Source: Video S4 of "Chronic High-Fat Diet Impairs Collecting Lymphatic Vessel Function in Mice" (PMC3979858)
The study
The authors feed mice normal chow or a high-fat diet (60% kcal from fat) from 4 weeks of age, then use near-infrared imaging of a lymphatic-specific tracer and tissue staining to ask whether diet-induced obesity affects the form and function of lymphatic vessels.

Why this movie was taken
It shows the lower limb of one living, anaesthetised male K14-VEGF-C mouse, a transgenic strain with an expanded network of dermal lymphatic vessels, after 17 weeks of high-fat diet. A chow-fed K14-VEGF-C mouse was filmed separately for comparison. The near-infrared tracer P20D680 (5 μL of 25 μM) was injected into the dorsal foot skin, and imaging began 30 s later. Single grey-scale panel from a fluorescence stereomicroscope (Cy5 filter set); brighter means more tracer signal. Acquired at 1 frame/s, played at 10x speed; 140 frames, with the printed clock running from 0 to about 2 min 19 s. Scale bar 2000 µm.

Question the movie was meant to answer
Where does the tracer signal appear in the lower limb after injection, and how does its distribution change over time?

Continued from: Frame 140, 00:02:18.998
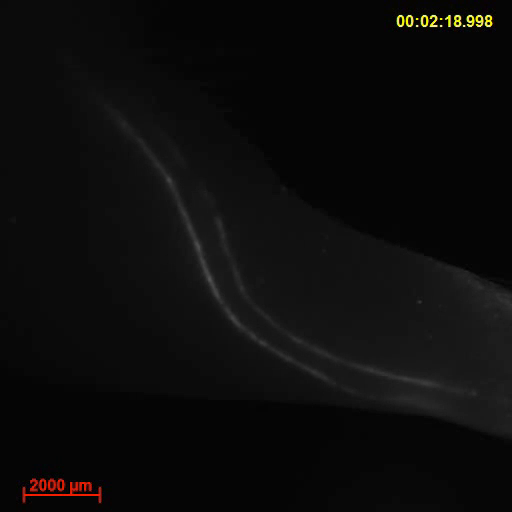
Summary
Collecting lymphatics drain the foot by taking up tracer from initial lymphatics and passing it toward the body, normally by rhythmic contraction of wall muscle between one-way valves. At 0 s, 30 s after injection, one collector already carries faint tracer over about 7 mm. It brightens in pulses, at first 7-8 s apart, and is fullest at about 33-50 s. A second, parallel collector appears near the foot from about 20 s, passes the bend by 37-44 s and reaches the kink's level by 58 s. It receives distinct loads near 30, 45, 56, 72, 86, 105 and 127 s, 11-22 s apart. The main vessel empties as travelling fronts at roughly 1-1.5 mm/s: from body to foot at 31-37 s, outward from mid-vessel at 59-63 s, and from foot to body at 72-77, 92-98 and 122-128 s. Conducted contraction explains both directions better than dilution. The main vessel's foot-side signal falls from about 50 s to well under half by 75 s and stays low, while the second vessel brightens to the end. Falling brightness means less tracer, not necessarily less lymph flow. Wall movement and valves are not seen directly, but the main vessel's apparent width just above the bend is about 5-9% smaller when emptied than at equal brightness when full, which supports contraction near the limit of resolution.

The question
Tracer appears first in one narrow collector running from the foot side up the leg (0 s), which brightens and lengthens toward the body by 31 s. A second collector then fills beside it (20-58 s), and by 139 s the two carry more similar signals. Distribution changes by pulsed transport along these lines. No dermal meshwork or spreading leak is visible, although this strain has an expanded dermal network; weak leakage could be lost in the tissue glow. In the study's separate chow-fed K14-VEGF-C movie, by contrast, tracer spreads from the foot into a growing, branching area of dermal vessels, clearly by about 50 s. The movie answers where and when tracer appears clearly. It answers how tracer is driven only partly, because contraction is inferred from brightness. One mouse per diet cannot show that obesity causes the difference; the injection itself could differ.

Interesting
1. The second collector fills later, and its load often rises near the foot as its neighbour's falls (55-58, 72 s). The vessels may drain separate foot territories and pump independently. Parallel collectors draining the same tissue can also differ in arrival time and pumping, as in the rat tail [PMC3744037]. Confidence is moderate. Two differently coloured tracers injected at separate foot sites, with contraction timed in each vessel, would test this.

2. The main vessel's emptying repeatedly stops about 0.8 mm on the foot side of the kink (23, 61, 69, 126 s), while lymph beyond brightens or holds. This fixed edge, rather than the bright point at the kink, may mark a valve. Confidence is moderate for a functional boundary and low to moderate for a valve. Staining this site for PROX1 and integrin-α9, plus faster, higher-magnification imaging, would test it.

3. The emptying fronts change direction, from body-to-foot early to foot-to-body later. The pacemaker site may have moved; raised inflow pressure favours forward conduction in isolated rat lymphatics [PMC12148206], so the injected fluid could contribute, although that pressure should be greatest early. Confidence is moderate for the directions and low for the cause. Calcium imaging of lymphatic muscle while foot injection volume is varied would test it.

